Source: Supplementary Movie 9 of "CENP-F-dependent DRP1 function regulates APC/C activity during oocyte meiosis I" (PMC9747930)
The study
The authors use fully grown oocytes from B6D2 F1 mice, maturing in culture, to test what the proteins CENP-F and DRP1 do in the first meiotic division. They remove a protein acutely by Trim-Away: injecting Trim21 mRNA together with an antibody against the target.

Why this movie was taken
It is the control of a pair. The oocyte received TRIM21 plus non-specific IgG, so DRP1 is not targeted; the partner movie uses anti-DRP1. The oocyte was also injected with mRNA for eGFP-cyclin B1 (green, reporting the amount and location of this tagged protein), held in milrinone for 2 h, then released into medium with nocodazole, a microtubule-disrupting drug used here to engage the spindle assembly checkpoint. Live confocal imaging, one oocyte, one green channel. The printed clock (h:m) runs from 00:00 to 14:00; the related figure counts time from nuclear envelope breakdown. About 30 distinct frames; no scale bar visible in the frames supplied.

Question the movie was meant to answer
How does the eGFP-cyclin B1 signal behave over time in a control oocyte kept in nocodazole?

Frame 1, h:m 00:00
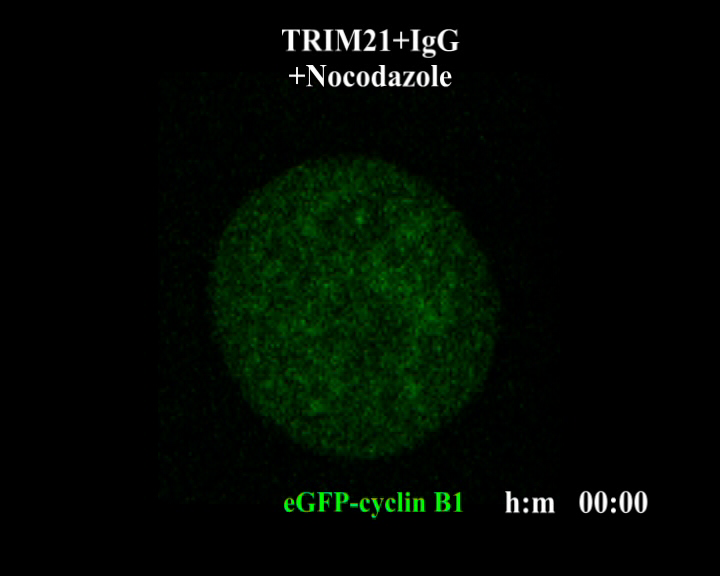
A fully grown mouse oocyte is entering its first meiotic division, a step driven by CDK1 bound to cyclin B1. Normally, cyclin B1 builds up through prometaphase while CDK1 activity supports spindle assembly. Once kinetochores are properly attached to microtubules, the spindle assembly checkpoint is satisfied, and APC/C-Cdc20 marks cyclin B1 for destruction by the proteasome. CDK1 activity then falls, allowing chromosome separation and polar body extrusion. Nocodazole removes the microtubules, so unattached kinetochores should keep the checkpoint signalling and restrain the APC/C. The experiment asks whether that restraint holds for hours when TRIM21 is paired with an IgG that leaves DRP1 in place. Because the reporter is translated from injected mRNA, its level reflects synthesis minus degradation.

At the start, the oocyte holds only a little eGFP-cyclin B1, seen as a weak signal spread through the cytoplasm with slightly brighter patches. No sharply bounded nucleus stands out, which fits time zero being nuclear envelope breakdown, although one noisy optical section cannot prove it. Chromosomes and microtubules are unlabelled, so checkpoint state must be inferred. The low level probably reflects early translation of the mRNA, perhaps with some continuing APC/C-Cdh1 turnover, which is known to limit cyclin B1 in prophase-arrested oocytes.

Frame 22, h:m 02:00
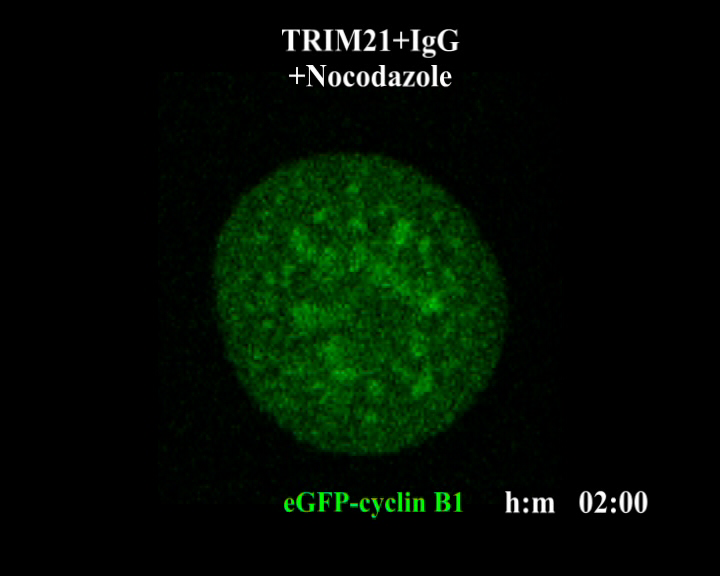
The oocyte is now making eGFP-cyclin B1 faster than it destroys it. The cytoplasmic signal rises from the start, by about a quarter in each of the first two hours. APC/C restraint probably contributes, together with continued translation of the injected mRNA, but this is not yet a test of the checkpoint: in undisturbed mouse oocytes cyclin B1 also climbs for several hours after nuclear envelope breakdown. The telling period comes later, when an unblocked oocyte would begin destroying it.

The added protein is uneven. Irregular patches sharpen through the inner cytoplasm, while the outer cytoplasm stays more uniform and brightens a little less. A small central area stays dimmer than the patches around it, probably where the nucleus has just dispersed and organelles have yet to move in. Cyclin B1 may be collecting in or near organelle-rich cytoplasm, such as clustered membranes or mitochondria, or being excluded from the spaces between; without organelle markers these remain guesses. The patches need not be chromosomes or sites of high CDK1 activity. The oocyte remains a single rounded cell without a polar body.

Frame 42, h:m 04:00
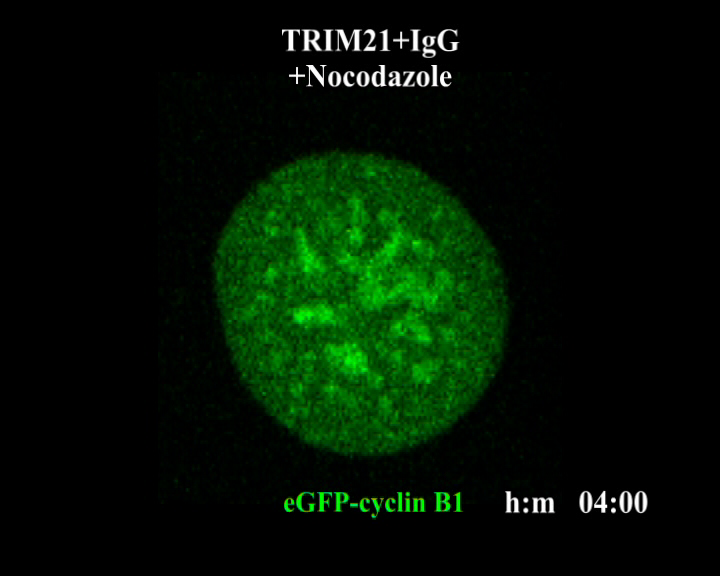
The oocyte is still making eGFP-cyclin B1 faster than it destroys it, so the reporter climbs steadily throughout the cytoplasm, including the outer zone, by about 40% since 02:00 and with no sustained fall. That fits an APC/C held in check, but an unblocked mouse oocyte would usually still be accumulating cyclin B1 this soon after nuclear envelope breakdown, so the checkpoint's hold remains untested.

The protein is also redistributed inward. The scattered inner patches become fewer, broader, brighter domains, some elongated, with dimmer cytoplasm between them, and the centre that was dim at 02:00 fills with reporter. Several domains form by 03:00 and keep roughly the same positions through 04:00, so they are lasting structures rather than noise. Probably organelle-rich cytoplasm, perhaps mitochondria and ER, is gathering and carrying or binding cyclin B1 with it. The study's IgG oocyte without nocodazole is far smoother at this age, so losing the microtubules may be what leaves this cytoplasm in separate clumps. Actin-driven movement or membrane clustering could still gather it; local recruitment of new protein is another possibility. The cell stays rounded, with no polar body.

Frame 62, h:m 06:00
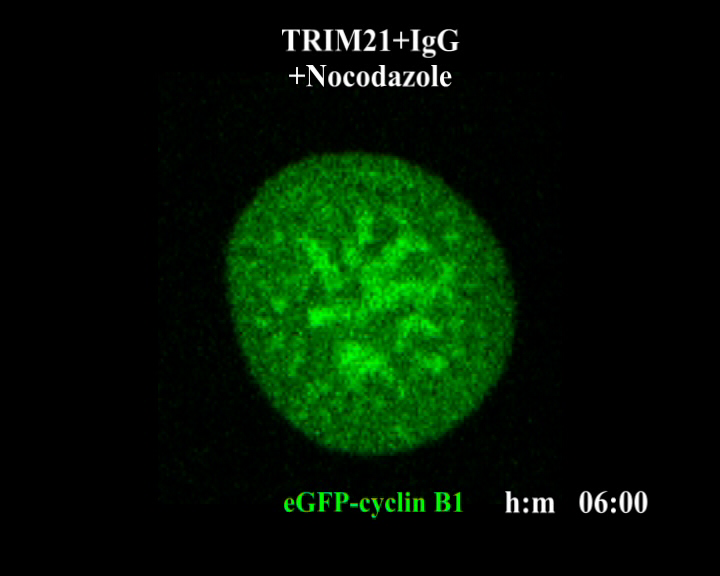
The oocyte is still gaining eGFP-cyclin B1, now approaching the time when the reporter's behaviour becomes informative. The rise since 04:00 is gradual and most obvious in the general cytoplasm, including the outer zone, with no sustained dip. In undisturbed mouse oocytes, APC/C-Cdc20 typically starts destroying cyclin B1 some hours after nuclear envelope breakdown, often around this stage or slightly later. Continued accumulation is therefore what unattached kinetochores holding back the APC/C would produce, though only the coming hours can separate a block from ordinary late prometaphase.

The inner domains have largely stopped reorganising: the same elongated and compact patches keep their relative positions, with only modest changes in outline. They stand out less because the cytoplasm between them has filled with reporter. This suggests that most new protein is soluble, while the patches mark a stable cytoplasmic architecture, probably clustered organelles, that moves little without microtubules. No polar body has formed.

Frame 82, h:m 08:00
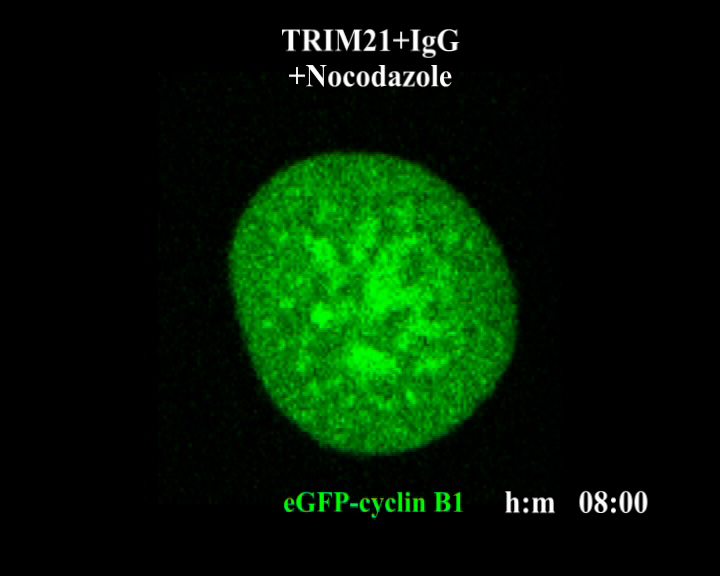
The oocyte keeps accumulating eGFP-cyclin B1 into the period when an undisturbed mouse oocyte would usually be destroying it before polar body extrusion. The outer cytoplasm gains about a third since 06:00, faster than in the two hours before, with no fall and no polar body by 08:00. The study's IgG oocyte without nocodazole peaked at about 05:00 and had lost more than half its reporter by now, although another undisturbed control was only just peaking. This favours a real block: unattached kinetochores are probably still generating the inhibitor that keeps APC/C-Cdc20 from marking cyclin B1 for the proteasome. Slow maturation, or translation of the injected mRNA outpacing partial degradation, could still contribute, so a longer plateau or rise would be stronger evidence.

The inner architecture persists, with slow local change. From about 07:00, the branched central domain fills in and becomes more compact, while neighbouring patches largely keep their places. Organelle clusters may be slowly coalescing, perhaps through actin-driven movement or membrane contacts, though drift through the optical section could also alter their outlines.

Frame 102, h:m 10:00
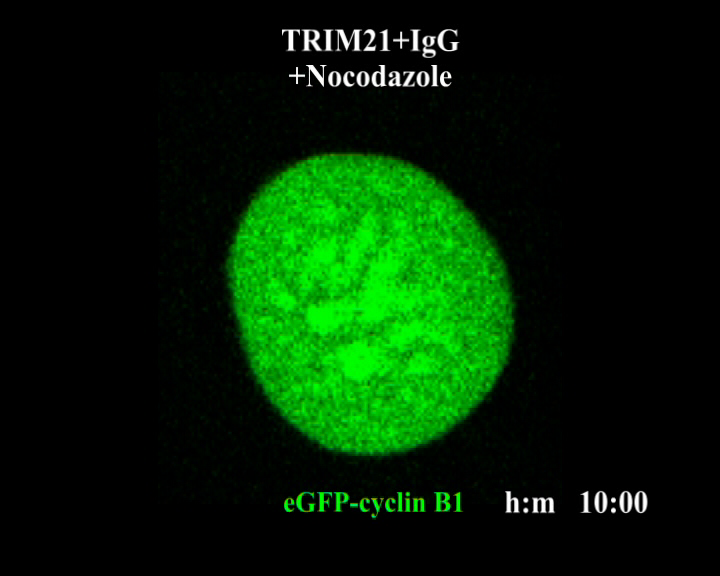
The oocyte is still building up eGFP-cyclin B1 when most undisturbed mouse oocytes would have destroyed much of theirs and be at or past polar body extrusion. In the study's undisturbed controls, two had already divided or were rebuilding cyclin by this time and a slower one was midway through its fall. Here the general cytoplasm, out to the cortex, gains about another third, with no dip and no polar body; the gain between 09:00 and 09:30 is nearly twice the usual half-hour rise, through faster net synthesis or a small focus shift. Slow maturation is now a weaker explanation, and a sustained checkpoint block a stronger one: unattached kinetochores are probably still restraining APC/C-Cdc20. The continued rise also means translation of the injected mRNA still outpaces any residual degradation, so leaky APC/C activity cannot be excluded.

The inner domains keep their layout but continue slow remodelling. One compact patch extends toward the central domain from about 08:30, and by 10:00 a bridge of reporter nearly joins them, consistent with gradual coalescence of organelle-rich cytoplasm; a fainter link seen at 06:00 had faded by 07:00. The patches stand out less as the cytoplasm fills. Until 08:00 this was a real change in partition, as new protein spread mainly through the soluble pool; now the brightest patches reach display saturation, so their own gains are hidden.

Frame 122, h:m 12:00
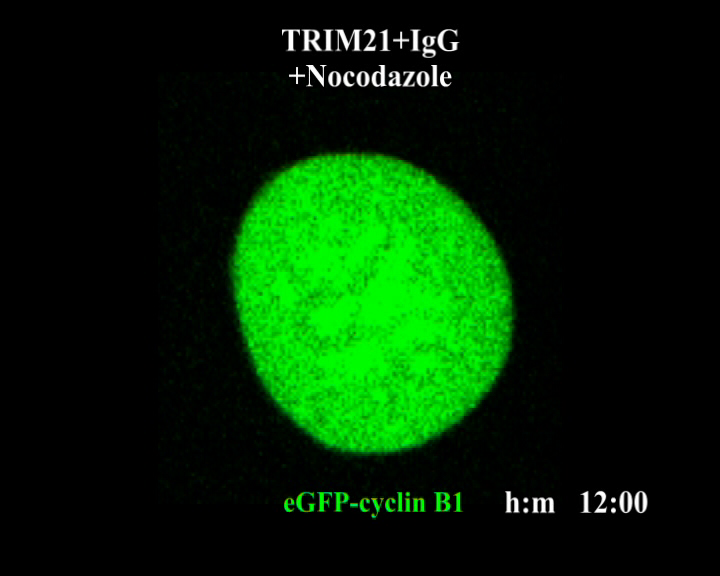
The oocyte is still in net cyclin B1 accumulation 12 h in, when an undisturbed one would usually have extruded its polar body and begun rebuilding cyclin B1 for meiosis II. This oocyte has shown neither the intervening fall nor a polar body, so its rise looks like prolonged meiosis I rather than that second accumulation. Unattached kinetochores are probably still restraining APC/C-Cdc20: in mouse oocyte halves, nocodazole preserves tagged cyclin B1 only where chromosomes are present (PMC3220673). The large pool of injected reporter may also help keep the cell in M phase, since even moderate overexpression of wild-type cyclin B1 can delay polar body extrusion (PMC6416240).

The reporter brightens out to the cortex, most clearly between 10:30 and 11:00 and more gently afterward. That step could be faster net synthesis or a small focus shift. The bridge between the compact patch and the central domain is strongest at 10:30, while still below display saturation, so the joining is real in this section. The other inner domains keep their arrangement. After that, much of the interior nears saturation, so a plateau there could go unseen, but the outer cytoplasm is still on scale and still rising.

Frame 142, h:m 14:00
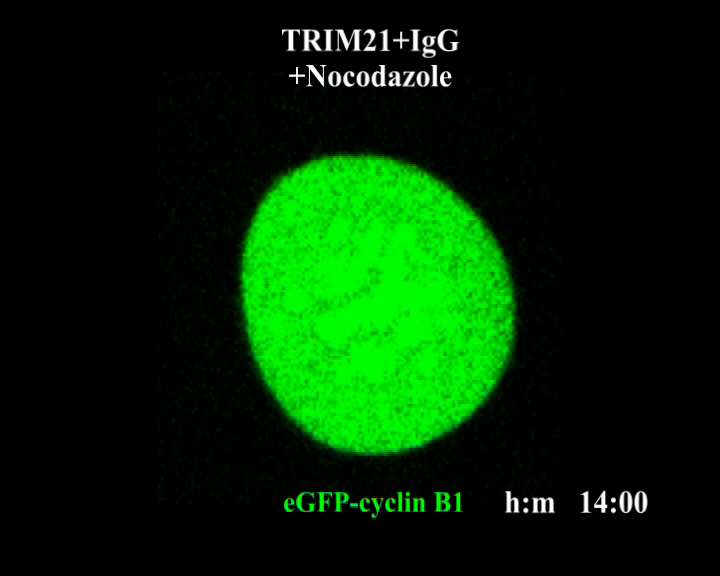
The oocyte ends the recording with its cyclin B1 still high: the checkpoint block has apparently held for 14 h, without a sustained fall in the reporter or a polar body. Accumulation nearly stops, however. The outer cytoplasm gains about 7% by 12:30, then only 1 to 2% per half hour to 13:30, against about 6% per half hour between 08:00 and 12:00, and is about 1% dimmer at 14:00. Most of the outer cytoplasm is below display saturation, and even its dimmest parts level off, so the slowing is probably real; the interior is too saturated to judge. That single dip is too small to count as destruction. Synthesis and degradation have come close to balance, either because the injected mRNA is being translated more slowly or because a little APC/C activity is leaking through: in mouse oocytes at a low nocodazole dose, cyclin B1 that cannot bind CDK1 is still gradually destroyed (PMC6416240). Unattached kinetochores are probably still restraining most APC/C-Cdc20, though the excess injected cyclin may help hold the cell in M phase.

The compact inner patch and the central domain remain continuous, but both now sit at saturation, so these hours add little to the case for coalescence. As a control, this oocyte sets the expectation of lasting cyclin B1 retention; DRP1's role needs the partner movie.

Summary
In meiosis I, cyclin B1 keeps CDK1 active until APC/C-Cdc20 marks it for destruction, allowing chromosomes to separate and a polar body to form. Unattached kinetochores, the expected result of nocodazole, should sustain checkpoint signalling that restrains the APC/C. The reporter shows synthesis minus degradation.

This oocyte began with little eGFP-cyclin B1 at 00:00 and gained it from the first hour, climbing through 04:00 and 08:00. It kept accumulating through 10:00 and 12:00, when an undisturbed oocyte would usually have destroyed much of its cyclin B1 and divided; the study's IgG oocyte without nocodazole peaked at about 05:00, lost more than half by 08:00 and showed a polar body by 10:00. After 12:30 the outer cytoplasm nearly levelled off, and a slight dimming at 14:00 is too brief to count as destruction. No polar body appeared in the imaged section. A sustained checkpoint block is the likeliest reading, perhaps reinforced by excess injected cyclin.

Meanwhile, the protein concentrated in inner domains that formed by 03:00 to 04:00 and filled the initially dim centre. They largely held their layout, and two of them joined by about 10:30, probably with organelle-rich cytoplasm.

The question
In this control oocyte, eGFP-cyclin B1 rises until about 12:30, then stays high and nearly level to 14:00, with no sustained fall. The movie answers the question clearly for direction and retention: 00:00, 04:00, 08:00 and 10:00 show the rise, and 14:00 shows the retained pool. It answers only partly for late kinetics: the outer cytoplasm is mostly on scale and shows the slowing, but display saturation could hide a small change within the inner domains. It does not directly show the mechanism: kinetochores, microtubules and APC/C activity are unlabelled, and continued translation could mask slow degradation. One oocyte cannot show variability, and DRP1's role requires the partner movie.

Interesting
1. Cyclin B1 concentrates in inner domains, clearest at 04:00. They could be mitochondria or ER clusters that bind it, or gaps between structures that exclude it. The IgG oocyte without nocodazole is much smoother at that time, so lost microtubules may leave these clumps. The pattern is certain, its identity and cause are not. Co-imaging organelle dyes, eGFP alone and endogenous cyclin B1 would help; photobleaching would show whether the protein exchanges.

2. The compact inner domain joins the central one between 08:30 and 10:30, before saturation hides the gap. Organelle-rich cytoplasm may coalesce without microtubules. I am moderately sure, since a weaker link came and went around 06:00 and this is one section. Unsaturated z-stacks with organelle markers, with and without actin inhibitors, would test this.

3. The oocyte's outline, already slightly oval, narrows a little: its long-to-short axis ratio goes from 1.09 at the start to 1.13 by 08:00, then holds, and the section shrinks by about 6% by 14:00. Cortical tension may change during prolonged M phase, or a slow tilt or focus drift may shift the section. The change is small but gradual, its cause unknown. Full-volume imaging, transmitted light and cortical tension measurements could separate these.

